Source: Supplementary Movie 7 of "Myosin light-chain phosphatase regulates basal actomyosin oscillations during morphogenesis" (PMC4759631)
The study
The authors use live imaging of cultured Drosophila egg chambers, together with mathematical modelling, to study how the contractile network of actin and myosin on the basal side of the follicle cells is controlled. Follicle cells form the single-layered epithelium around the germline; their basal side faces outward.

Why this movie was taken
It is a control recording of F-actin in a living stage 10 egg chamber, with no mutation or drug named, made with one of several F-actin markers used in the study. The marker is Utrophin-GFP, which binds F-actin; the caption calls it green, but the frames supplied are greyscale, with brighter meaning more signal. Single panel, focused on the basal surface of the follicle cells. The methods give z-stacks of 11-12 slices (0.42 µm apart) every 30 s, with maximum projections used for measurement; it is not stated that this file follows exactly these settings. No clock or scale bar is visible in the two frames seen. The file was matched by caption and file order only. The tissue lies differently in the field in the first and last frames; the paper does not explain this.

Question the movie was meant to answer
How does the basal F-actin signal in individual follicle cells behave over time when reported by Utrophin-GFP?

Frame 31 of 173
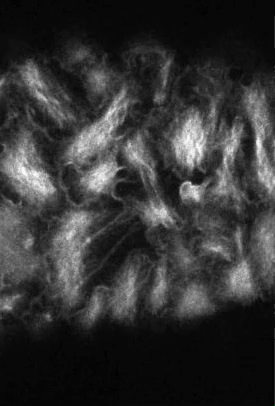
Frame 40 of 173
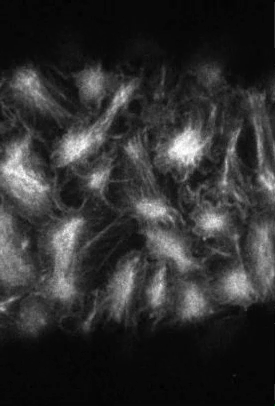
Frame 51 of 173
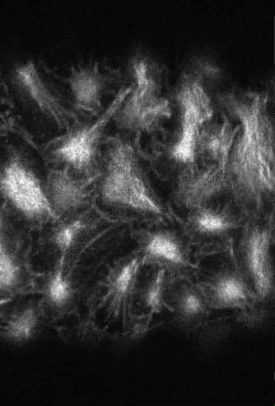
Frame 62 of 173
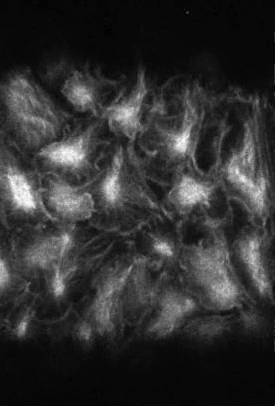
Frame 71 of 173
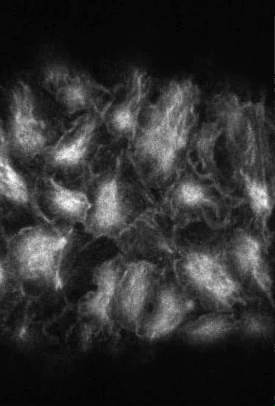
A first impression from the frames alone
A cell repeatedly gathers its actin at the same end, as if the contraction site had memory. Frames show the upper-middle cell concentrating actin at its end nearer the tissue centre near 40-45, 59-64, 84-94 and 138-173, although mats spread toward the tissue edge in between. The two-lobed cell concentrates at its lower end near 128-138 and again near 158-165, while new mesh appears on the upper side near 143 and 165. Inference: assembly and compaction sites may be spatially separated and fixed, by stable adhesions, uneven matrix stiffness or polarised Rho/ROCK regulation. Tissue curvature could favour brightness at the more in-focus end.

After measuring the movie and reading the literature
Actin swings between two ends of a cell
In one of the two follicle cells followed, actin repeatedly gathers near the same end but builds up more weakly at the opposite end in between, and the gathering place moves with the cell, so there is no evidence for a fixed, remembered contraction site.

The claim needs more cells, chosen blind and outlined with a membrane marker, and an adhesion or Rho readout. The first was not done and the labels do not exist in this file. A field-wide test of whether compaction returns to the same place was negative, though weak. What follows rests on 2 hand-picked cells.

The upper-middle cell can be followed through frames 22-173 as a teardrop with fibres running from a broad inner end to a narrow end at the tissue rim. Its actin is most concentrated near frames 39, 63, 94, 141 and 167, in the inner half 5 of 5 times; the round at 63 is weak. Moving the hand-read axis by 8 pixels or dividing out position-dependent brightness leaves this in place. Of 120 random axes, only 1 had peaks so tightly placed, but 13 were just as one-sided. The second cell, followed from frame 108, compacts at its lower end in 2 of 2 rounds, with mesh spreading above in between.

The description leaves out the other end. In the first cell the rim end has weaker peaks at frames 51, 72, 115 and 150, and is briefly the brightest part at 114-118. The ends are in antiphase (-0.72; median -0.61 with axis jitter), beyond every circular shift and all 120 random axes. This is one cell and about 3-4 cycles; the second cell was not tested for antiphase.

The site is not fixed in the tissue. By frames 140-173 the inner focus lay 40-50 pixels, about half a cell length, from where local drift would have carried it. That speaks against a stationary adhesion or stiff matrix patch. Cell shape or polarity deciding the end is inference.

Curvature probably weakens the rim signal: normalising raises the share of rim-peak frames from 3% to 41%. It cannot create antiphase, and compaction shows no midline bias (21 of 52 events, p=0.21). An out-of-phase neighbour at the rim is not excluded without a membrane label.

None of 4 other files showed a repeat. Myosin pulses in Movie 2 look nearly central, by a method biased that way; the actin files could not be followed long enough.

The source paper, in the text and Figures 5, 7 and 8 seen, measures intensity, not position; Supplementary Figure 2 was unavailable. The nearest known work shows filaments forming at the front and disassembling at the rear of pulsing, spreading follicle cells (PMC11001887). I regard this as a variant of that kind of polarised pulsing.

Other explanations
1. Curvature or focus dims the rim end and makes the inner end look stronger (about 20% as main cause). For: the rim peaks are weaker; cell A's rim end lies at the tissue edge; normalising raises rim-peak frames from 3% to 41%. Against: after normalising, 96% of concentrated frames still peak in the inner half; static shading cannot give antiphase; no midline bias. Sharpness anticorrelated with brightness (-0.64), but noise-dominated.
2. The rim patch is a neighbouring cell pulsing out of phase (about 12%). For: no membrane marker; two out-of-phase neighbours would give antiphase. Against: mesh and fibres run continuously across at frames 46-54, 104-112, 122-134.
3. Fixed site from adhesions or matrix stiffness (about 5%). For: return over a few rounds. Against: shift of about half a cell length; two foci.
4. Chance and selection (about 8%). For: chosen cells, few rounds, field null, 13 of 120 one-sided random axes. Against: only 1 of 120 as tight, 0 of 120 as antiphase.

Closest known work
Nearest: PMC11001887 (Li 2024; opened in part). S10B-12 follicle cells with ruffles, repeated basal actomyosin pulses and spreading; filaments form at the cell front and disassemble at the rear. Same: pulses in ruffling, deforming cells, with assembly and loss at opposite ends. Left as new: return of compaction to one end over several rounds with a weaker antiphase focus at the other, in one cell. The passages read do not test this. Whether this movie is that late stage is inference.

PMC5865161 (Qin 2018; opened in part): ROCK starts at the junction and flows to the medial cortex. Same: propagation within a pulse. Differs: centripetal; no end preference found in the passages read.

PMC5399299 (2017; opened in part): adhesions control Rho1 activity and the distribution of oscillations. Same: a way to position pulses. Differs: no repeated-site test found.

PMC7263567 (2020; opened in part): fibres detached in integrin mutants still pulse. Same: basal pulses in follicle cells. Differs: does not address position.

PMC7174421: title and opening only; not opened.

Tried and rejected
Global phase correlation and optical flow gave less motion than cell A showed; block matching was used as a cross-check. Field-wide recurrence and midline tests were null. Sharpness was noise-dominated. Sqh centroid analysis is partly circular. Not done: blinded axis analysis of more cells; cell B antiphase. Not possible here: membrane, adhesion, matrix or Rho readout.

